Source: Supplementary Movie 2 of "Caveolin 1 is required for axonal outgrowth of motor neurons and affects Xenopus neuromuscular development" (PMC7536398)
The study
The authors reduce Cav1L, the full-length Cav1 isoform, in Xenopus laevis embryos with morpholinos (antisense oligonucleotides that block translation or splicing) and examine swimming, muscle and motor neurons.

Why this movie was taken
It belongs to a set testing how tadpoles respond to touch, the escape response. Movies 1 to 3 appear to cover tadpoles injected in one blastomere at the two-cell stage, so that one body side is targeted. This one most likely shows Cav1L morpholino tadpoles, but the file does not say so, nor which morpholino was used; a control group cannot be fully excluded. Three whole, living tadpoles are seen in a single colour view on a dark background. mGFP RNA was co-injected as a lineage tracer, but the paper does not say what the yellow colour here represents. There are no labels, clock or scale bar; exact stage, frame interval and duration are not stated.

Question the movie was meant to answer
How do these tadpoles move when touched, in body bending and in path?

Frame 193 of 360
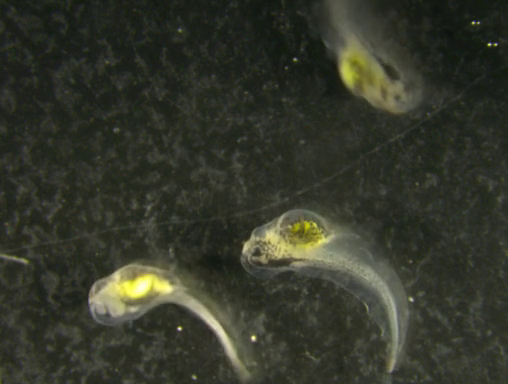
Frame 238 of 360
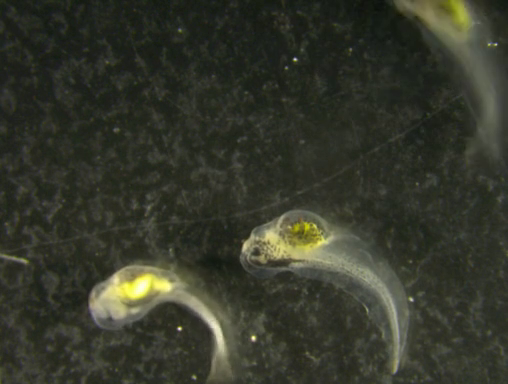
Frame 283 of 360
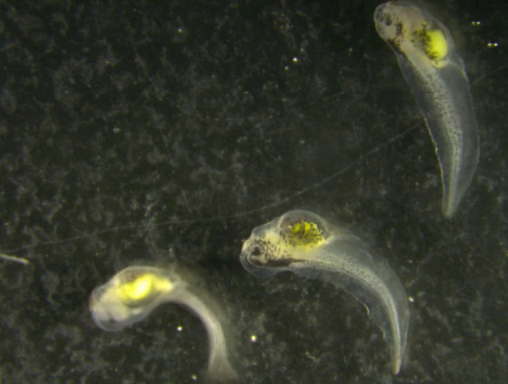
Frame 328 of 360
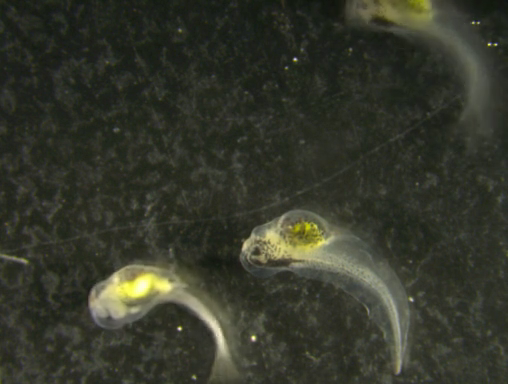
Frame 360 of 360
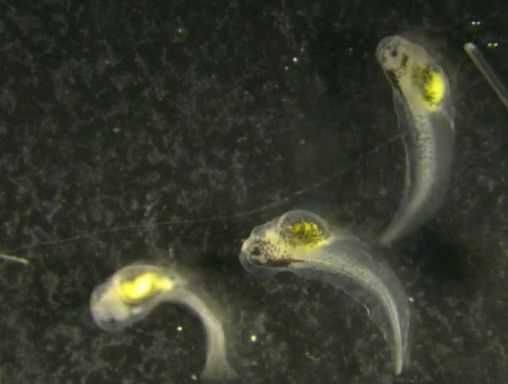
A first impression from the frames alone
A body curve remains after swimming stops. Seen: the middle animal stays sharp and keeps a large curve from about 185 to the end. The upper rests in a shallow curve near 267-288 and 360. The lowest keeps a clear trunk-tail angle when its tail sharpens at 193-195. Inference: notochord, myotome or fin deformity, or steady muscle tone, underlies the active bends. An axial defect would confound reading the circling as a nerve or muscle activation defect.

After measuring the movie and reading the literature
One circling tadpole stays bent upward at rest
One of three tadpoles in this circling movie lies still with its tail strongly bent toward the back, and a second is bent more weakly; the paper pictures a similar upturned tail without discussing it, and the cause was not tested.

The deciding tests, anaesthesia and sections, cannot be run on a movie, so the cause of the bend stays open.

What is seen: one of three animals keeps a strong bend at true rest. The middle tadpole stops near frame 185, its head then stays still, and its axis turns 83-84 degrees in four of four measured frames. The tail tip opens by about 2.5 pixels, slowing with time. The upper animal, one of three, keeps a weaker bend of 31-49 degrees that changes between bouts; its lowest value overlaps with a file 2 animal. The lowest does not belong in the finding: its tail keeps beating, and the sharp tail at 193-199 is one phase of a beat.

The first reader missed the plane. In the middle and upper animals both fins are spread in view, with the yolk outside and the back inside the curve. The bend is toward the back. Weak muscle on one side should bend a tadpole left or right, so a nearly constant dorsal curve is better read as body shape. That step is inference; steady tone remains possible.

Other movies: none of four shows a rest bend as strong. In file 2, also circling, tails turn 8-26 degrees, and two animals are mildly bent toward the back. One file 2 animal lay almost straight and later bent into a C and circled. This argues that a strong rest bend is not required for circling, but it is one animal, its tail tip was out of view at first, and its straightest frame is an oblique view. Most tails in files 4 and 5 are nearly straight, while one file 5 trunk is curved; these look younger and their treatment is unlabelled.

The middle animal circles with its back inside the loop, with 88-123 degrees of bend in three hand-marked frames. For this animal, shape may add to turning. The paper's nerve explanation is not refuted: it shows disorganised myotomes and stunted motor axons, and swimming defects after neural but not somite targeting.

The paper calls the morphology mild, yet Fig. 1B shows an upturned splice-morpholino tail, unmentioned in legend or text. The nearest outside paper opened reports bent or short axial mesoderm after Cav1 morpholino, and cav1L is expressed in notochord. Bent axes are common in morphants. What is left as new is small: a measured dorsal bend outlasting swimming in one circling tadpole, and the advice to score rest shape beside swimming.

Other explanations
1. Sustained tone or contracture of dorsal myotome (about 22%). For: slow opening and the upper animal's changes. Against: almost constant over 170 frames. Slow opening also fits passive elastic recovery.
2. Resting pose or contact with dish (about 8%). For: file 2 animals rest with up to 26 degrees. Against: 68-74 degrees is far outside those.
3. Projection of a left-right bend on a rolled body (about 5% for the middle animal). Against: both fins lie flat in view. More likely for the lowest.
4. The bend as main cause of the middle animal's circling (about 20%; overlaps the above). For: it circles with its back on the inside. Against as a general cause: one file 2 animal.

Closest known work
PMC7536398 (source, opened): Fig. 1B already shows the same kind of bend, milder, in a still splice-MO animal. Left as new: that a strong bend lasts after swimming in one circling animal, with numbers and plane.
PMC6821757 (opened, passages): nearest outside paper; Cav1 morpholino in Xenopus gives bent or short axial mesoderm at gastrulation. Same gene, plausible cause; no tadpole posture or swimming in passages read.
Abstracts only: PMC7012607 and PMC6981171 (zebrafish dstyk, notochord vacuoles, bent spine); PMC7645368 (slow myosin mutation, notochord kinks and scoliosis); PMC6309551 (caveolin inhibition as a notochord injury method). Different genes or animals.

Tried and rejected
First tracing over trunk plus tail ran into the yolk in several file 4 and 5 animals; not used, and in it file 4A (43) and file 5 curved (40) approach the upper animal's 50. Replaced by post-vent tails; seeds and snapped traces mostly agree within 10 degrees, but M5d and M4F snapped to yolk or fin at the vent (differences to 27 degrees). Yellow-centroid tracking only confirmed that the middle animal stops by about 185. Rejected: that all three animals keep a rest curve (1 keeps beating), and that a strong rest bend is required for circling. The active-to-rest ratio was dropped because of blur and mixed methods. Searches found no paper linking rest curvature with circling in Cav1 tadpoles.

